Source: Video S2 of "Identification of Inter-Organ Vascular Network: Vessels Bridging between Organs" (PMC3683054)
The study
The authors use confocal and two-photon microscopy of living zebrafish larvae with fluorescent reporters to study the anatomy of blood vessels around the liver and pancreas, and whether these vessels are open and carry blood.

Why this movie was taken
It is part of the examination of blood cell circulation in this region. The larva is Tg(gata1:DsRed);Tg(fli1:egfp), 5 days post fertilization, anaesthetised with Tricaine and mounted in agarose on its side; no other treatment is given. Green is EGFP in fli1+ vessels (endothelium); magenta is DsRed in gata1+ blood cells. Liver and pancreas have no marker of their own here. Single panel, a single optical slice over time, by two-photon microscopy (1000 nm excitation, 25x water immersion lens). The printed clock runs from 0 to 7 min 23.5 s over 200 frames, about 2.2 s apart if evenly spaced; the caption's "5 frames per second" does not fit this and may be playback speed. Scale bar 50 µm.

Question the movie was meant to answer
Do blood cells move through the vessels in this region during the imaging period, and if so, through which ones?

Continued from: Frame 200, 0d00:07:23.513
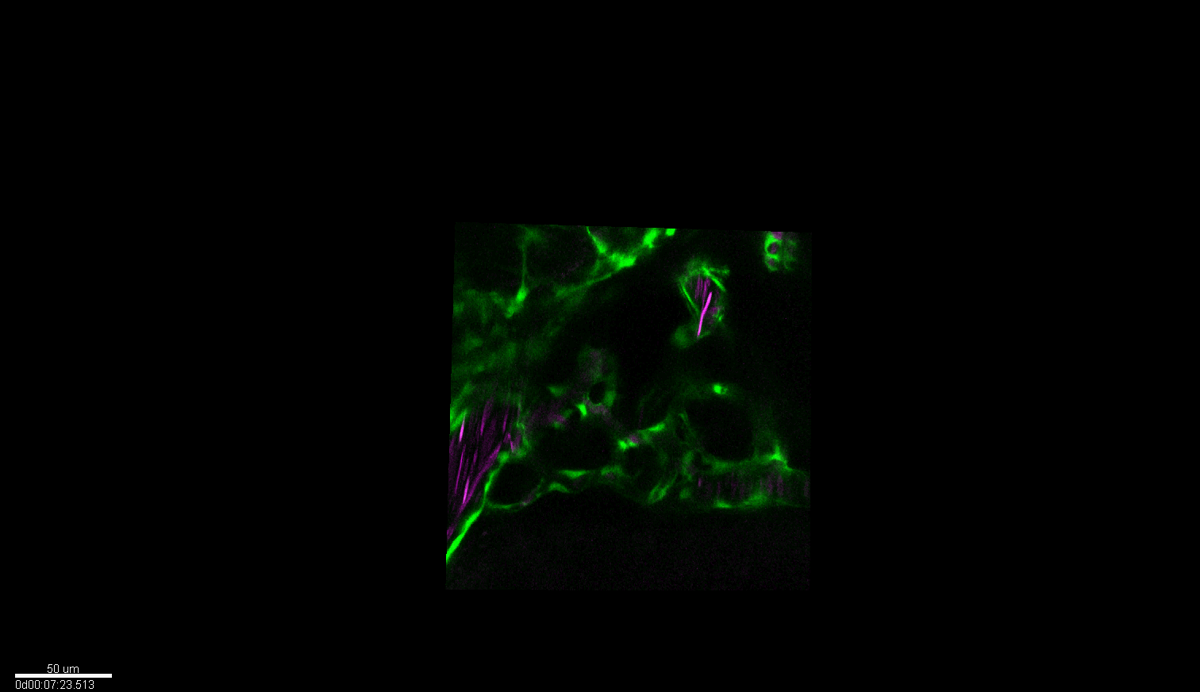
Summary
The heart drives red cells through endothelial tubes around unlabelled tissue, with steady traffic in wide vessels and intermittent traffic in a fine mesh between them. The left and upper-right vessels show DsRed streaks throughout, while the lower-right vessel carries weaker, variable streaks. Most mesh channels fill and empty within one or two scans. Long DsRed bodies traced a thin-walled connection from the endothelial node, at about 53 and 176 s to the mesh's lower border and at 105 s into the branch toward the lower-right vessel; 160 and 314 s show the same gap in use. At about 301 s a 45 µm body ran from just outside the left vessel's inner corner along the lower channel. The short tube below the branch is much slower: a dim cell took about 40 s to creep 18 µm into and down it (51–91 s), and two cells queued there at 125–127 s before clearing. Cells tracked in this tube moved away from the branch. No channel was seen to stay blocked. The endothelial layout hardly changed, so the varying signal reflects traffic, not remodelling. Uneven cell entry at branch points probably explains the bursts, though cells passing between scans or outside the slice were missed.

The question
Yes, blood cells move through these vessels, but the movie answers the question only partly. Changing streaks fill the left and upper-right vessels in every scan, and lower-right streaks are clear at 160 s and 348 s. Mesh traffic is shown by the long bodies at 53, 105, 160, 176 and 301 s, the cell at the mesh top at 109 s and the weak signal across several channels at 443 s, together with the clearing between them. The far upper-right pair is perfused repeatedly from the first minute, for example at 38 s and 207 s. A thin thread seen on several scans between 107 and 423 s probably marks a narrow link from the upper-right vessel to the mesh. Direction is readable only in the short tube. Unresolved are direction elsewhere, complete routes, whether channels without visible cells carry plasma, and which vessels belong to liver, pancreas or gut.

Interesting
1. Neighbouring channels receive unequal shares of cells; the ringed profile's centre was nearly always dark, with one clear cell at 129 s. Unequal splitting of cells and plasma at branches could cause this; in microchannel networks, the slower daughter branch can carry only plasma [PMC6941945]. The uneven traffic is fairly certain, the cause here is not. A fluorescent plasma tracer with fast volumetric imaging would separate plasma-only flow from no flow.

2. Red cells follow a path across the mesh where Fli1:EGFP is weak, though above the level of the tissue beside it. It may be a very thin-walled capillary, or its wall may lie partly outside the slice. Reuse is well supported, wall structure is not. A membrane-targeted endothelial reporter in a z-stack, or electron microscopy, could decide.

3. Some cells creep through the short tube at roughly 0.4–2 µm per second, while neighbouring routes clear within one scan. A narrow lumen that squeezes cells is one explanation, and a small pressure difference along the tube is another. The slow, outward movement is well supported, the cause is not. Imaging lumen width and cell shape there at tens of frames per second, alongside heartbeat, would distinguish them.

